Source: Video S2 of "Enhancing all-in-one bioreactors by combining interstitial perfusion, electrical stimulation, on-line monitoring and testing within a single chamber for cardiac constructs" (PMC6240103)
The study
The authors build a transparent culture chamber with glass windows and built-in electrodes for 3D cardiac constructs. Neonatal rat heart cells in Matrigel are seeded on a porous collagen sponge (about 8 mm wide, 2 mm thick) and cultured for 7 days with bidirectional perfusion, electrical stimulation or both.

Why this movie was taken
It is part of the test of optical access to the construct. Neonatal rat cardiomyocytes are labelled with calcein AM, a dye that marks live cells (not a calcium sensor), shown in grey. At day 7 the chamber was taken off the bioreactor frame and viewed through its window with a fluorescence microscope, the construct still in its holder. Single panel with text overlays; no external pacing is mentioned. The culture condition, objective (2x, 4x or 10x available) and frame interval are not given. Scale bar 500 µm.

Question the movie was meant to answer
Can labelled cells be seen in the construct inside the closed chamber, and what, if any, movement do they and the construct show over time?

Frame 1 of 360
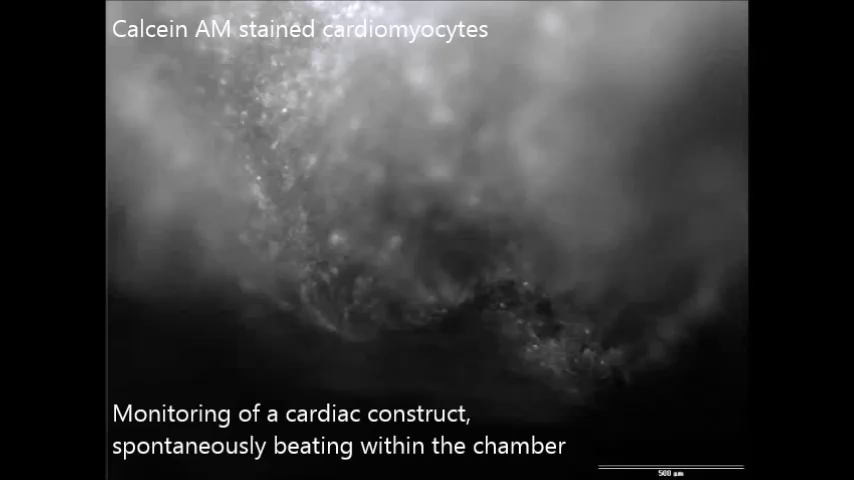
This is a small piece of engineered heart tissue: neonatal rat heart cells held in Matrigel within the pores of a collagen sponge, seven days into culture. Living cells take up calcein AM, cut it with their esterases and retain the fluorescent product behind intact membranes, so the signal reports viability, not calcium or cell type; fibroblasts would label too. Neonatal cardiomyocytes can depolarise spontaneously. In such cultures, calcium entry triggers release from the sarcoplasmic reticulum, myofilaments shorten, and gap junctions can spread excitation so that many cells pull together on the compliant matrix. The movie tests whether such contraction is visible through the chamber window as cells and scaffold being displaced and recoiling.

At this moment the construct holds many living cells. They appear as bright points, densest in a band running down to the construct's ragged lower margin and in a second cluster farther along it, outlining folds and a dark, probably pore-like hollow. The broad haze is probably live cells above and below the focal plane of this thick tissue, so brightness cannot be read as cell density. The caption states that the construct beats spontaneously, but one frame cannot show whether it is relaxed or contracted, or how well its cells are coupled.

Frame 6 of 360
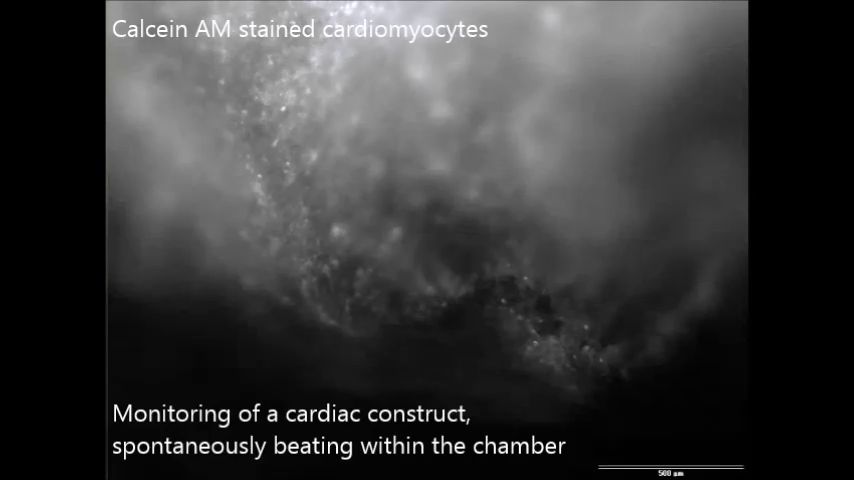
The construct starts a contraction. The live cells and their matrix hold still to frame 4, jump abruptly at frame 5 and move only slightly farther by frame 6. Cells in the blurred patches beside the dark hollow and along its rim are drawn into the construct by roughly 25 µm, those on the outermost ragged margin nearby by about 15 to 20 µm, the second cluster by about 12 µm and the upper dense band by about 10 µm.

Because the displacement is uneven, and tissue on opposite sides of the hollow also edges together by a few µm, the tissue is shortening or folding locally rather than sliding as a whole in its holder. Its abruptness argues against slow drift. Probably a group of coupled myocytes has fired and its force is carried through the Matrigel and collagen. The cells that move most may be towed passively, so their movement does not identify them as the contracting ones. No recoil is seen yet, so this is one pull, not a rhythm, and with no frame interval its speed is unknown.

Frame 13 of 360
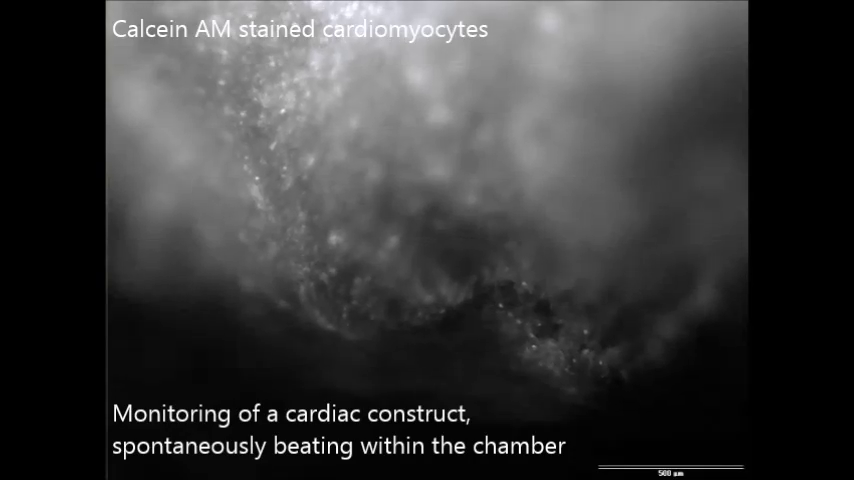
The construct is now relaxing. Its live cells stay near their inward position through frame 10, are a little more than halfway back toward the free margin at frame 11, nearly all the way at frame 12, and at rest by frame 13. Cells beside the dark hollow return by nearly 25 µm, those at the nearby ragged margin by about 15 to 20 µm, and cells along the upper dense band by about 10 µm.

The return is similar in size to the earlier inward pull and opposite in direction, which strengthens the reading of that pull as a contraction. All regions also end about 5 µm to one side of where they began. Because cells that beat strongly and weakly share this shift, it is probably movement of the whole construct, chamber or stage rather than unfinished recoil. It is still a single cycle, so it does not establish a rhythm.

In cardiomyocytes generally, relaxation follows calcium being pumped back into the sarcoplasmic reticulum by SERCA and expelled by sodium–calcium exchange, so that cross-bridges detach. Here the deformed collagen and Matrigel probably then spring back and carry the cells with them. Calcein shows this displacement but not the calcium fall behind it.

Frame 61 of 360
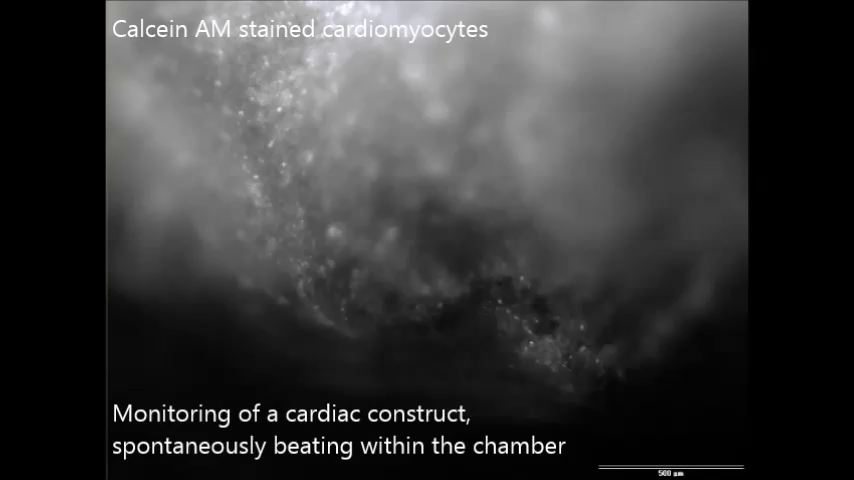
The construct is now contracting repeatedly. Live cells beside the dark hollow, relaxed at frame 13, are drawn roughly 20 to 25 µm inward four more times, with pulls beginning near frames 17, 34, 45 and 55, and return to rest between them; at 61 they are still held inward. The single cycle seen earlier was therefore part of beating. With the first pull at frame 5, beats come on average every 12 to 13 frames. The separate intervals look uneven, but the recording repeats pictures for up to about six frames here, so this need not be irregular firing.

The pulls are similar in size, and along the direction of pull the cells return to within a few µm of the same place, so the matrix recoils largely elastically. The shared sideways shift continues, adding about 10 µm by frame 53 in every region. Cells in the upper band again move about half as far or less in each pull, which argues against the whole construct shaking in its holder.

No pacing is mentioned, so the rhythm probably comes from the myocytes themselves. Neonatal cells are known to depolarise spontaneously, partly because their resting potential is poorly stabilised; one group may be driving coupled neighbours, but the movie does not reveal where excitation begins.

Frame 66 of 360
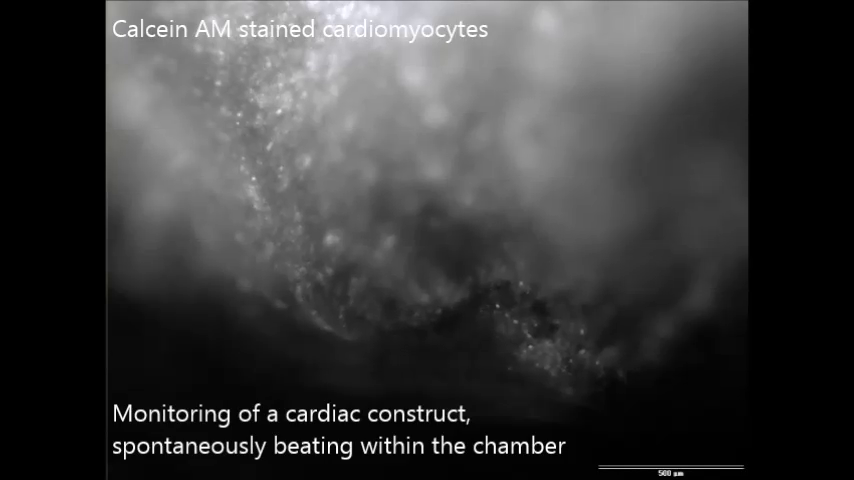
The construct relaxes from the contraction seen at frame 61 and then rests. Live cells beside the dark hollow travel back toward the free margin, covering about two thirds of their path by frame 63 and nearly all of it by frame 64, then hold still through frame 66. Their return is roughly 25 µm, against about 15 to 20 µm for cells at the nearby margin and about 10 µm along the upper band, the same uneven pattern as before.

Blurred, out-of-focus patches above the hollow move the same way, so the pull probably extends through some depth of the tissue rather than being confined to the sharply focused cells.

The quick return followed by stillness resembles a beat's relaxation and diastole. Probably the myocytes' cross-bridges have detached as calcium fell, the matrix has recoiled to its slack shape, and pacemaking cells are drifting toward their next firing threshold. Calcein shows neither the calcium nor the voltage.

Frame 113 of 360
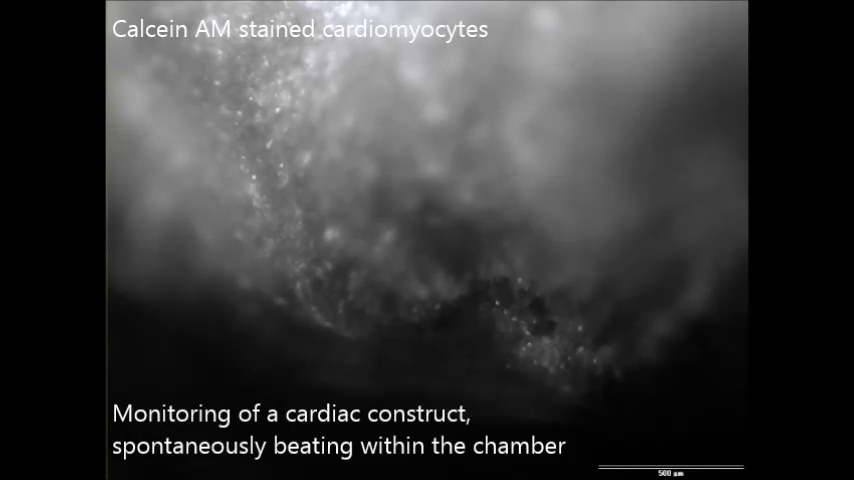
The construct keeps beating. Live cells beside the dark hollow, at rest at frame 66, are pulled inward by roughly 20 to 25 µm four more times, with pulls beginning near frames 70, 82, 96 and 109, and come back to rest after each of the first three. Their partial position at frame 82 is the start of a beat, complete by frame 84, and at 113 they have just begun to relax. The beats now come 12 to 14 frames apart, a steady rhythm given that repeated pictures blur each timing by a frame or two.

The pulls stay the same size, so no waning force is visible, and the tissue still recoils along the direction of pull. Every region has moved a further 5 µm or so sideways, more slowly than at the start, as a construct or stage settling into place might. Cells at the margin beside the hollow again move less than those above it, and cells in the upper band least of all. This repeated pattern probably reflects stable routes of force through the tissue, set by where myocytes pull and where the scaffold is stiff or held.

The cells also keep their calcein signal, consistent with intact membranes during beating, though this says nothing about their calcium.

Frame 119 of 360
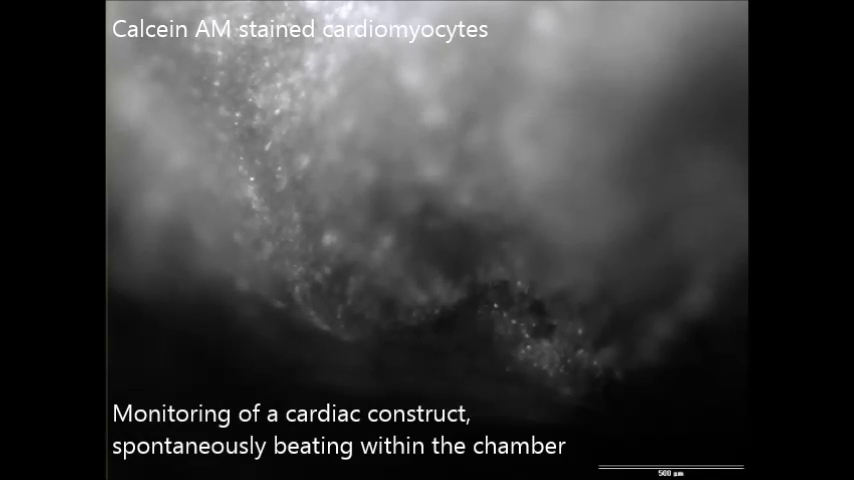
The construct finishes relaxing from the contraction still visible at frame 113 and comes to rest. Live cells beside the dark hollow, already starting back at 113, travel most of the remaining way toward the free margin by frame 115, move only slightly farther by frame 118 and are still at 119. They cover roughly 15 to 20 µm, against about 10 µm for the second cluster across the hollow and about 7 µm for the upper band.

The sharply focused cells and the blurred patches around the hollow move back over the same frames, with no visible lag among them. The pulling myocytes therefore probably release nearly together, as gap-junction coupling would allow. One tethered sheet of matrix recoiling around a small active group would look the same, so this does not prove electrical synchrony. The dim, blurred margin beyond the second cluster seems to recoil slightly later, but image compression could delay such faint tissue.

The fast return tapering into rest repeats the earlier relaxations, suggesting that the cells still switch off fully between beats, with no sustained shortening left behind.

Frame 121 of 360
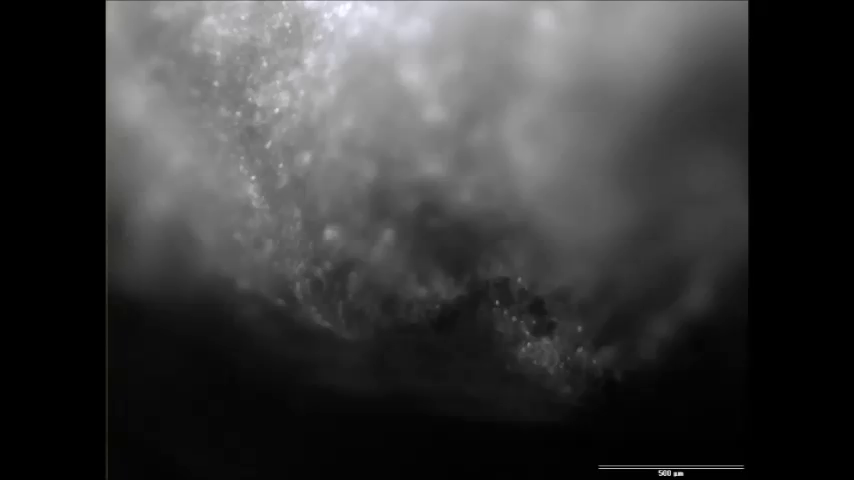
The construct has begun another contraction. Live cells beside the dark hollow, at rest at frame 119, lie roughly 15 µm farther into the tissue at frame 121. Cells at the margin below them are drawn in by about 10 µm, the second cluster by about 6 µm, and cells in the upper band by only a few µm. The captions disappear over the same interval, so an edit could be suspected, but the familiar uneven displacement, the tissue's unbroken position and an onset 12 frames after the last one all support a real beat in one continuous recording.

Pacemaking myocytes have probably crossed threshold again, with calcium release re-engaging cross-bridges and the pull spreading through cells and matrix. The ten pulls begun so far average about 13 frames apart. Such a steady interval would suit a stable pacemaking group, although excitation itself is not visible.

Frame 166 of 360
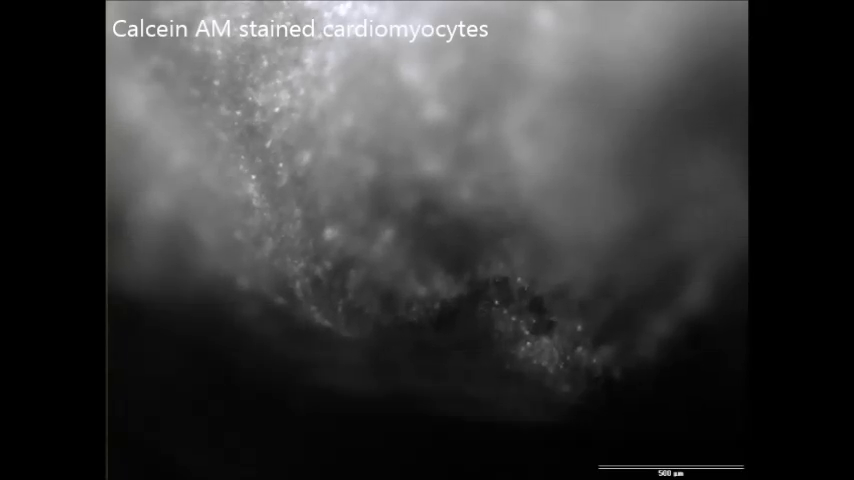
The construct completes the beat begun at frame 121 and goes on through three more contractions. Live cells beside the dark hollow reach their full inward position by frame 124 and are back near rest at 129; they are then drawn in from about frames 135, 147 and 161, resting in between, and at 166 are just starting to move back. Each excursion is about 20 to 25 µm there, nearer 13 µm in cells of the adjoining dense band and about 11 µm in the second cluster, so neither the strength nor the resting position along the pull visibly changes. The sideways shift adds only about 2 µm more.

The beats come 12 to 14 frames apart, with none missing and none extra. The slightly smaller displacement at 166 is therefore a full contraction beginning to relax, not a weaker one.

Such regularity would suit a dominant pacemaking group that entrains its neighbours, probably through gap junctions, though excitation itself is unlabelled.

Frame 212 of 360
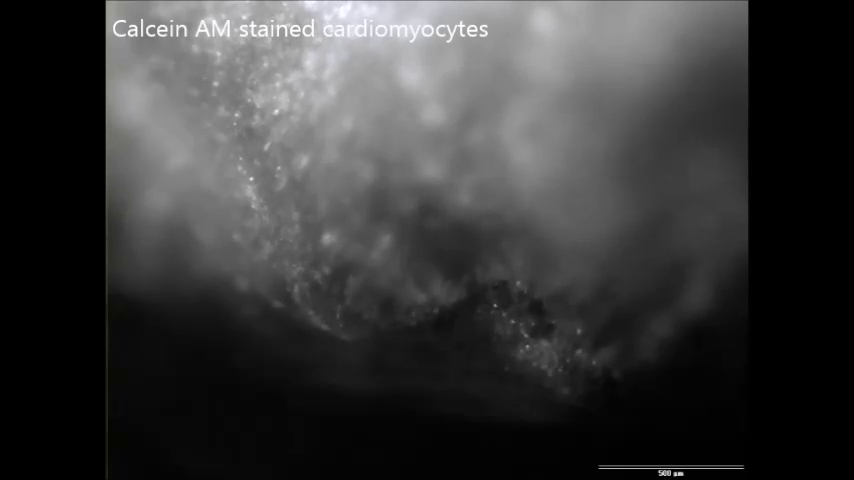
The construct is still beating, and at frame 212 it is at rest. Live cells beside the dark hollow finish relaxing from the beat seen at 166 by about frame 168, then contract fully three more times, from about frames 173, 187 and 200, coming back to rest between. The excursions are roughly 20 to 25 µm there and about half that in the second cluster. Along the direction of pull the resting places agree to within a few µm, so the matrix still recoils without visible creep.

The positions at 166 and 174 belong to two beats, with a clear rest between them. At 204 both regions lie only part of the way in because that beat, fully developed at frames 200 to 203, is relaxing; it is no weaker than the others.

The intervals of 13 to 14 frames continue the earlier rhythm. Probably the same pacemaking myocytes keep firing steadily, and each beat's calcium is cleared in time for the tissue to return to slack before the next.

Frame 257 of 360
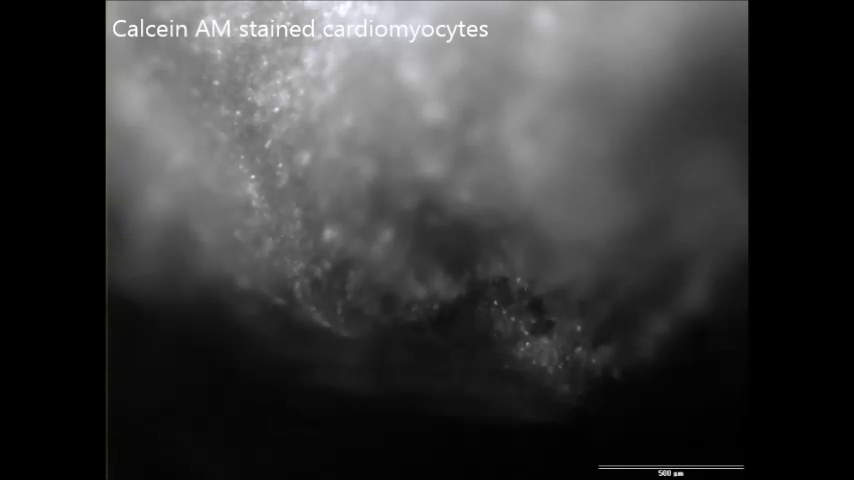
The construct contracts four more times, and frame 257 catches it beginning to relax from the fourth. Live cells beside the dark hollow, at rest at 212, are pulled in by roughly 20 to 25 µm from about frames 214, 227, 238 and 253, and return to within a few µm of rest before each new pull. At 257 they still lie about 15 µm inward. The second cluster moves in step by about half as much.

The four pulls match earlier beats in size and come 11 to 15 frames apart, averaging 13, a spread that repeated pictures in the recording could produce by themselves. Neither a weakening nor a change of pace is visible.

Probably the pacemaking myocytes keep firing steadily and each calcium release is still cleared in time, letting the matrix return to slack. The slow sideways shift has almost stopped, while the beat itself has not changed, which supports the idea that the shift is separate from contraction.

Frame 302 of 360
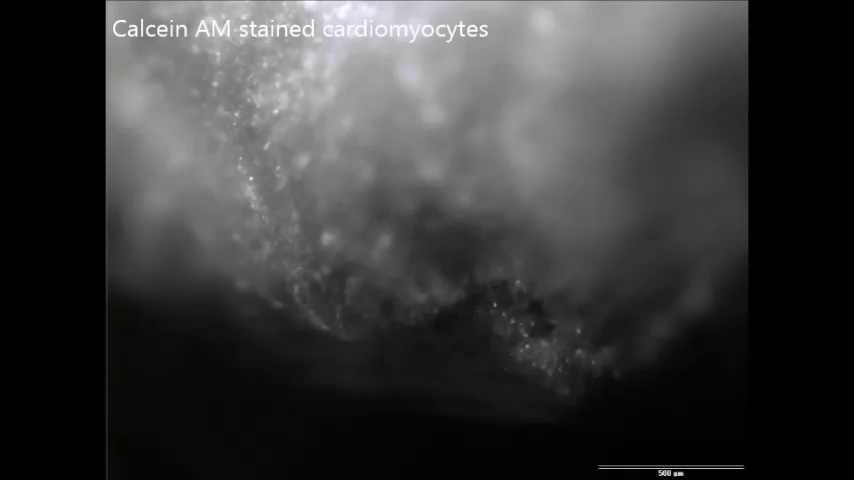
The construct contracts three more times and is relaxed at frame 302. Live cells beside the dark hollow, about 15 µm inward and relaxing at 257, are back at rest by 260. They are then pulled in fully, by roughly 20 to 25 µm, from about frames 264, 278 and 289, and come to rest after each. The second cluster moves in step by about half as much, and the upper band by about 9 µm.

The positions at 257 and 265 belong to two beats, one relaxing and one rising. At 272 and 295 the cells are caught about halfway through relaxation; the beat before frame 295 was at full size from 292 to 294, so none has weakened or failed.

The last pull begins 11 frames after the one before it, against 14 for the previous interval. That could be a slightly early beat, as spontaneously firing neonatal myocytes can produce, but each picture is repeated for several frames here and the difference is within that uncertainty. The steady size of the pulls and the return to rest show no lasting loss of force or recoil.

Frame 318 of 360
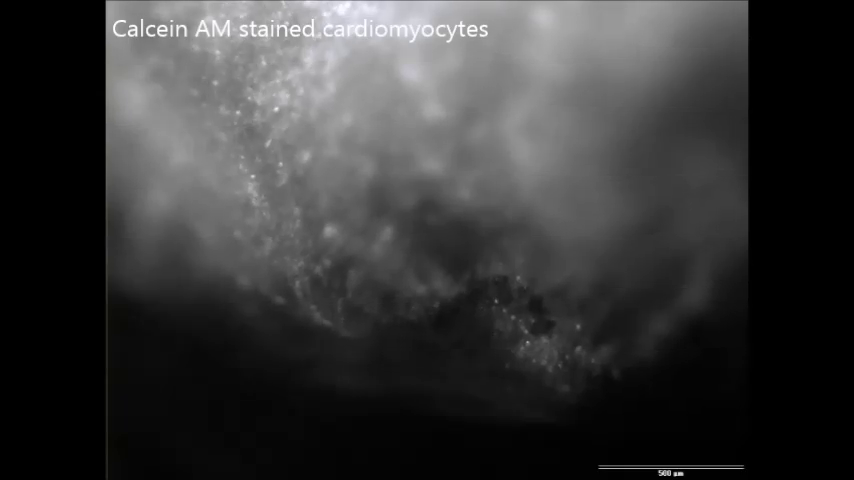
The construct completes one full beat and is contracted in the next at frame 318. Live cells in the blurred patches beside the dark hollow, at rest through 304, are a little over 20 µm inward at 305 and hold there to 307. They have started back by 308, are most of the way home at 311 and at rest by 313. The next pull begins at 316 and is complete at 318. The second cluster keeps step, moving about 10 µm.

The first pull is complete from one picture to the next while its return takes about six frames, a faster rise than fall, and the following pull also rises within two or three frames. This is probably because calcium release engages cross-bridges quickly, whereas calcium removal, cross-bridge detachment and matrix recoil take longer.

Both beats are full-sized. The first comes about 16 frames after the one before it and the second about 13 frames later, so after a slightly long gap, part of which may be repeated pictures, the pacemaking myocytes have probably kept their earlier pace, although their firing is not itself visible.

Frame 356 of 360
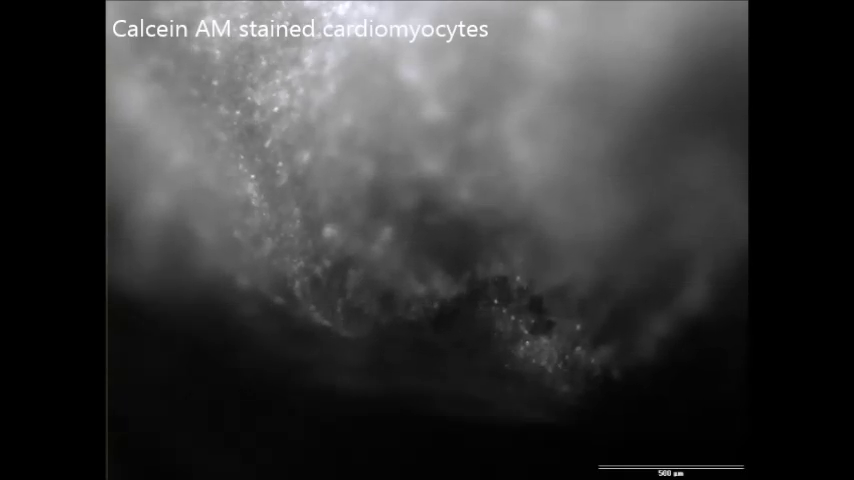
The construct contracts three more times and is drawn in at frame 356. Live cells in the blurred patches beside the dark hollow, contracted at 318, are at rest by 325. They are then pulled in by roughly 20 µm from about frames 330, 343 and 356, and come back to rest after the first two. The second cluster follows by about 10 µm, so the same regions still pull most and least.

The beats are 12 to 13 frames apart, with no extra or missing beat between them, and from the first pull at frame 5 to this one the average interval is 13 frames. That is a steady rhythm for tissue described as beating spontaneously.

Pacemaking myocytes probably keep entraining coupled neighbours, with enough time between beats for calcium removal and matrix recoil. The cells still retain calcein and the construct still recoils to a similar resting shape, so membrane integrity and elastic recoil show no visible decline by this late point.

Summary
Neonatal rat heart cells in Matrigel and collagen contract and pull their scaffold inward, then relax so that it recoils. Calcein shows that the labelled cells are alive and moves with them. The force presumably follows spontaneous excitation and calcium release, neither of which is visible.

The construct begins 28 contractions, the first at frame 5 and the last at 356, on average every 13 frames. Most come within a frame or two of a perfectly regular count; the recording repeats pictures for several frames at a time, which limits the timing of each beat. Without a frame interval, this cannot become a heart rate. Cells beside the dark hollow move about 20 to 25 µm per beat, the outer margin nearby about 15 to 20 µm, the second cluster about 11 µm and the upper band about 9 µm. The rise takes about two frames or less, the return about six. The first beat is slightly the largest; afterwards the size does not decline and no beat is weak or missing. All well-tracked regions also shift sideways by roughly 25 to 30 µm, about 60% of it by frame 55 and nearly all by frame 170. This is probably the construct, chamber or stage settling rather than contraction.

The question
The movie answers clearly that labelled cells can be seen in the construct. Individual live cells are resolved in the dense band and second cluster, though much of the thick tissue remains a blur. It also clearly shows repeated, regular inward movement and recoil of cells and matrix. Uneven displacement, with tissue on opposite sides of the hollow edging together during each pull, supports tissue contraction over rigid shaking. The movie answers only partly how the tissue beats: it does not give rate in time, force, the site of excitation or which cells contract. That beating is unpaced rests on the caption.

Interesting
First, among the tracked cell groups, those beside the hollow move most and the upper band least. This could mark an active myocyte group or simply compliant tissue near a hollow and a free edge; the pattern is certain, its cause is not. Strain mapping with calcium imaging, then myocyte staining and local stiffness measurements, could separate these.

Second, the sharply focused regions move together with no visible lag. This may reflect gap-junction coupling, but passive towing would look the same, so my confidence is low. In other neonatal rat constructs in collagen and Matrigel, connexin 43 at day 7 was still spread along the cell membrane and rarely at cell contacts [PMC3829928], so coupling at this age should not be assumed complete. The faint margin beyond the second cluster seems to recoil a frame or two late, but image compression could cause this. Fast voltage or calcium mapping, with and without a gap-junction blocker, would test coupling. Blocking contraction with blebbistatin would show whether excitation still spreads without mechanical towing.

Third, the rhythm is steady: no beat is dropped or added in 28. In neonatal rat monolayers, variation in the interval between beats has been used to judge how stable the spontaneous rhythm is [PMC4452796]. One dominant pacemaking group is a likely explanation, but regular beating alone cannot exclude an outside stimulus. I am confident of the regularity at this coarse timing, less of its source. A faster recording with known frame times and electrograms would measure the true variation.

